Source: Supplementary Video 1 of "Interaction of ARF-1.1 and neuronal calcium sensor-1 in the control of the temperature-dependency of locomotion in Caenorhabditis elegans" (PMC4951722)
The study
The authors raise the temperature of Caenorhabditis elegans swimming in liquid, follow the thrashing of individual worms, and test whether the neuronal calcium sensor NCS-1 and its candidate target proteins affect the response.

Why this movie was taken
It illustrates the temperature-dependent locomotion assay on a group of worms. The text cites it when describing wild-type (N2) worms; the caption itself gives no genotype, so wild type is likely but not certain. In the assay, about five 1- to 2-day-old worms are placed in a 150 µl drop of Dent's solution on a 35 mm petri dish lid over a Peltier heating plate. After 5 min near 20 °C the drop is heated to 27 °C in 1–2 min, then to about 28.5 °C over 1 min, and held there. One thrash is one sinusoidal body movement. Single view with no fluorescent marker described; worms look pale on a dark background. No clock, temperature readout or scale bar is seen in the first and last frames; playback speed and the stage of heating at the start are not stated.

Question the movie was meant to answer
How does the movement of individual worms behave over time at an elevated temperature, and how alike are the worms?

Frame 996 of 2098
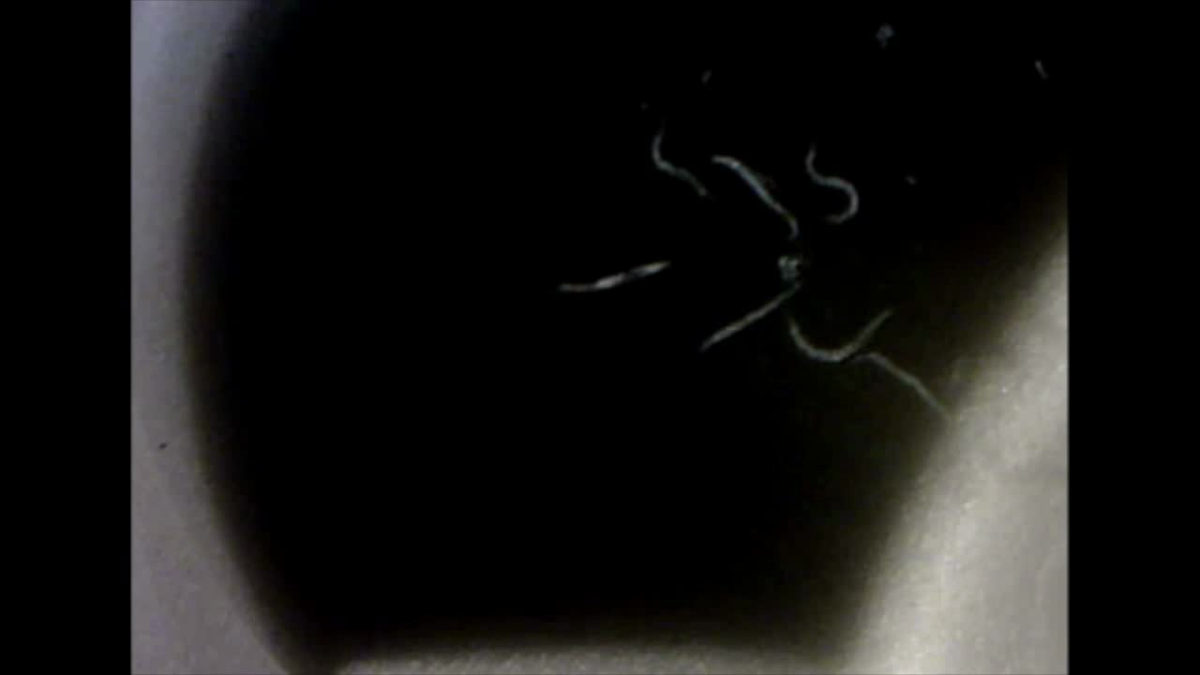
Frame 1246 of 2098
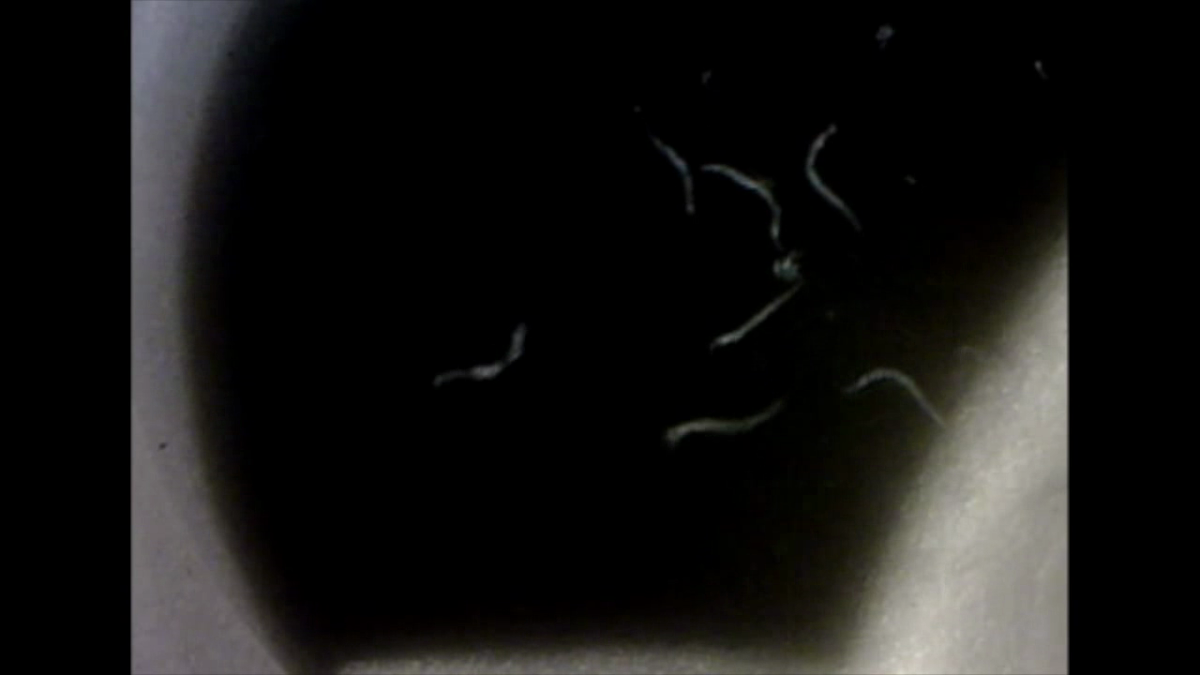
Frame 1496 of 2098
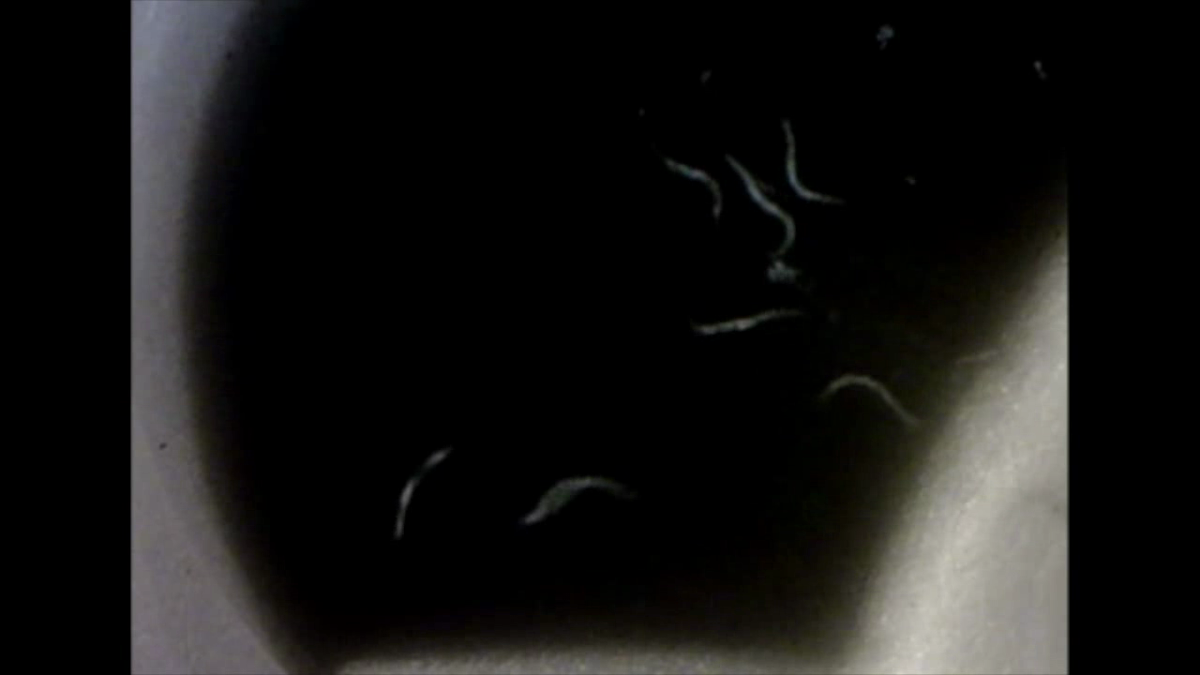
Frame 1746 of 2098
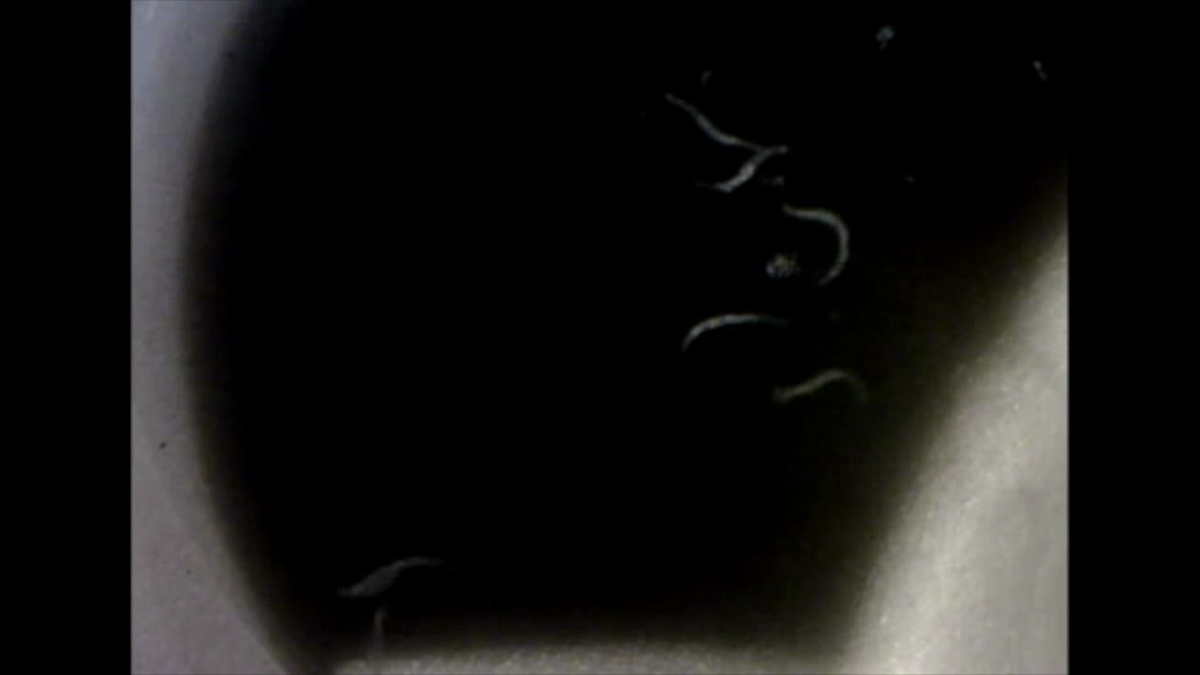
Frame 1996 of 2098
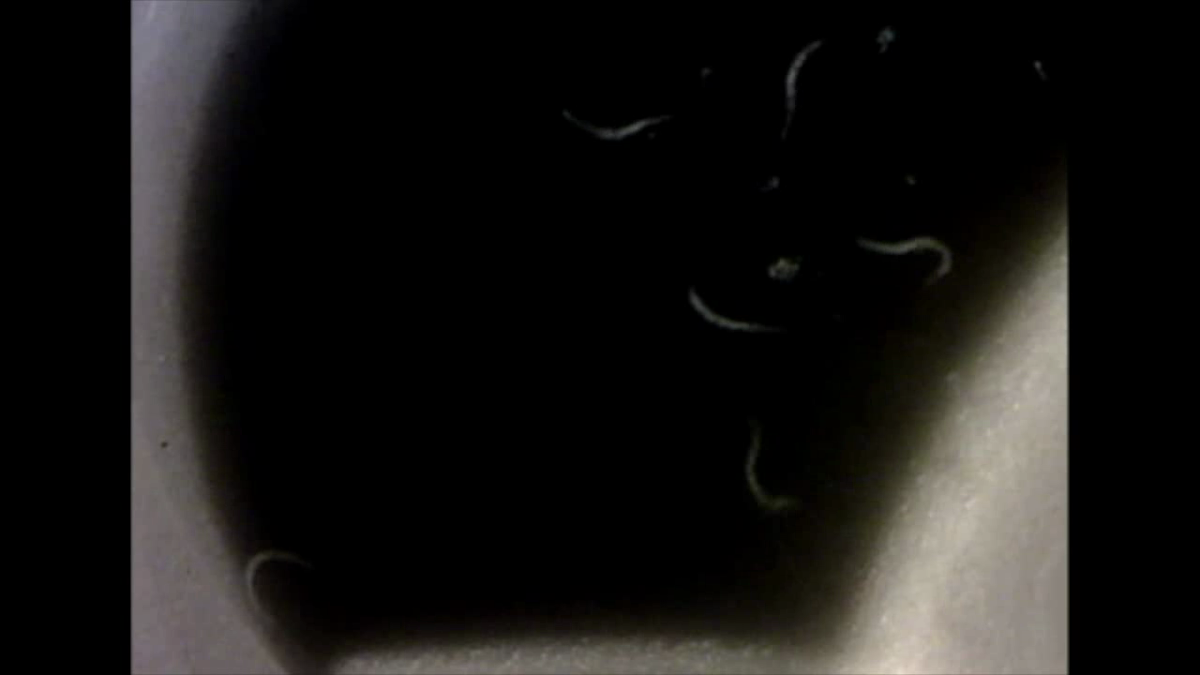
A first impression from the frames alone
Recovery looks like a switch between a slow, deep-bending gait and a fast swimming gait. Seen: five worms restart with full-depth bends but take several seconds per cycle. Two others in the same drop thrash at about 1.5 strokes per second. The edge worm goes from swings of two to four seconds to about 1.3 strokes per second within about a second (around frames 1750-1800), with bends no shallower. Several slow worms hold S or J shapes, which recall crawling more than the C-shapes of swimming. Established: C. elegans has a slow, short-wavelength crawling gait and a fast, long-wavelength swimming gait, and serotonin and dopamine help switch between them. Inference: worms leaving the block may re-enter locomotion in a crawl-like mode even in liquid, then switch to swimming. Contact with the dish floor, or weak reciprocal inhibition that only slows the rhythm, could give the same picture. The opening card says normal motility has resumed, yet at first this fits only two of seven worms.

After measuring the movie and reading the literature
Heat-paralysed worms regain swimming speed gradually
In one drop, worms coming out of heat paralysis first made full-sized but very slow bends, and three of the five then sped up over about 10-25 seconds, mostly with swimming-like body waves rather than by jumping from crawling to swimming.

The claim was that worms leaving heat paralysis use a slow crawl-like gait and then switch abruptly to swimming. I traced the midlines of the seven worms in the recovery clip and measured stroke rate, bend depth and wavelength.

What limits the answer comes first. Only one drop and one selected clip exist, so repetition and the mutant or deep-drop tests cannot be run. A simulated abrupt switch often fits a ramp as well as a step, so the model fit counts only for the edge worm E, not for T or R. One slow worm, C, does have crawl-length waves.

The slow phase is real. Five of seven worms begin near 0.15-0.25 Hz, while two in the same drop beat at about 1.5 Hz. E's slow bends are as deep as its fast ones. The two fast worms show no trend, so playback speed is excluded and general warming or cooling is unlikely.

The stated switch was not found. E's rate by epoch is 0.23, 0.32, 0.39, 0.67, 0.90, 1.05, 0.94, 1.22 and 1.29 Hz; it had left its slow strokes about 7 s before the stated jump, though its rise is irregular. In three of five slow worms (E, T, R) the rate already climbs within the slow phase (rho 0.64, 0.82, 0.87). C is hidden at the key time, and M slows again.

Nor is the slow phase generally crawl-like. A test with known waves shows that the method would detect a crawl wave. In E, T, R and M, 3 of 30 slow windows were below 0.8 body length; in C, 5 of 5 were. C overlaps debris at the time and lengthens its wave after leaving it. Published work puts crawling below one body length and swimming above.

So, for E, T and R, I favour one swimming rhythm regaining speed gradually (about 75%). The cause was not tested. GABA loss slows swimming, which is only a lead; floor contact cannot be judged.

The paper reports recovery and calls paralysis all-or-none, from rates sampled every 5 min. Figs 1 and 2 and Supplementary Fig 1 plot mean rates, times and durations, not this ramp. A slow phase of 10-25 s does not disturb a mean of about 700 s. The nearest published analogue is slow bending after electric shock (PMC5036823); ordinary rest bouts end suddenly. What is left as new is a short time course in a few worms.

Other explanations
1. Crawl-to-swim gait switch, about 12% as the general account (about 40% for C alone). For: C has about 0.5 body-length waves in 5/5 slow windows, about 1.0 when fast; T and R have 3/20 short slow windows; a jittery step can mimic a ramp in the fit. Against: E and M 0/10 short slow windows; rates climb within the slow phase of E, T and R; E's stated jump is absent. C overlaps the debris clump while its wave is short.
2. Contact with debris or floor sets the slow rate, about 10% as sole cause. For: C leaves the clump at about frames 1649-1697 and beats near 0.9 Hz by 1722. Against: E, T and R are slow without touching the clump. Floor contact cannot be judged from one view.
3. Weak reciprocal inhibition limiting rate, about 20% as mechanism beneath the ramp; untested. For: losing GABA transmission slows swimming. Against: acute block there also lowers amplitude and wavelength, while bends here stay deep.
4. A shared trigger (cooling, oxygen, disturbance), about 25%, compatible with the best explanation; untested. For: E, R and T accelerate in the same half minute. Against: no rate change in L and B; the clip was chosen to show recovery.
5. Playback or tracking artefact, <3%: L and B show no trend in the same frames; slow strokes are visible by eye.

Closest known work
Nearest result: PMC5036823 (opened, passages). After electric shock in liquid, worms are paralysed, make slow unilateral bends and then resume swimming within seconds; the authors did not consider wave speed. Same: slow bending before swimming. Different: heat block lasting minutes, two-sided travelling bends, and a measured rise in rate.
PMC4951722 (opened): same assay and movie; recovery reported, paralysis called all-or-none, no ramp.
PMC3765893 (opened, passages): earlier form of the assay; thrash rate only after 10 min at 28 C.
PMC7478975 (opened, passages): ordinary swimming in liquid 'ceased and resumed suddenly', two-state; here rate rises gradually in 3 of 5.
PMC7986531 (opened, passages): GABA loss slows crawling and swimming; mechanism lead only.
PMC4277086 (opened, passages): swim wave longer than the body, crawl shorter; single graded gait favoured, driven by medium.
PMC2834598 (opened, passages): quiescence bouts in liquid; acceleration not found.
Left as new: the time course of stroke rate and wavelength on leaving heat paralysis, in one drop. Searches found no such report, but covered only open papers by title and abstract.

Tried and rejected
First array load ran out of memory; repeated with one channel. Debris drift check failed because the windows missed the specks; the drop edge moved under 10 px within the recovery clip. Long-window frequency fits in clips 1 and 2 were unreliable, replaced by half-cycle counts. The step-versus-ramp fit was calibrated and found weak, so it is no longer used as main evidence. The doubling time for C is dropped, as its fit spans a tracking gap. Synchrony of recovery was not pursued as a finding, as the clip was selected. Slowing at the onset of paralysis could not be tested: clip 2 shows worms already still or already thrashing.

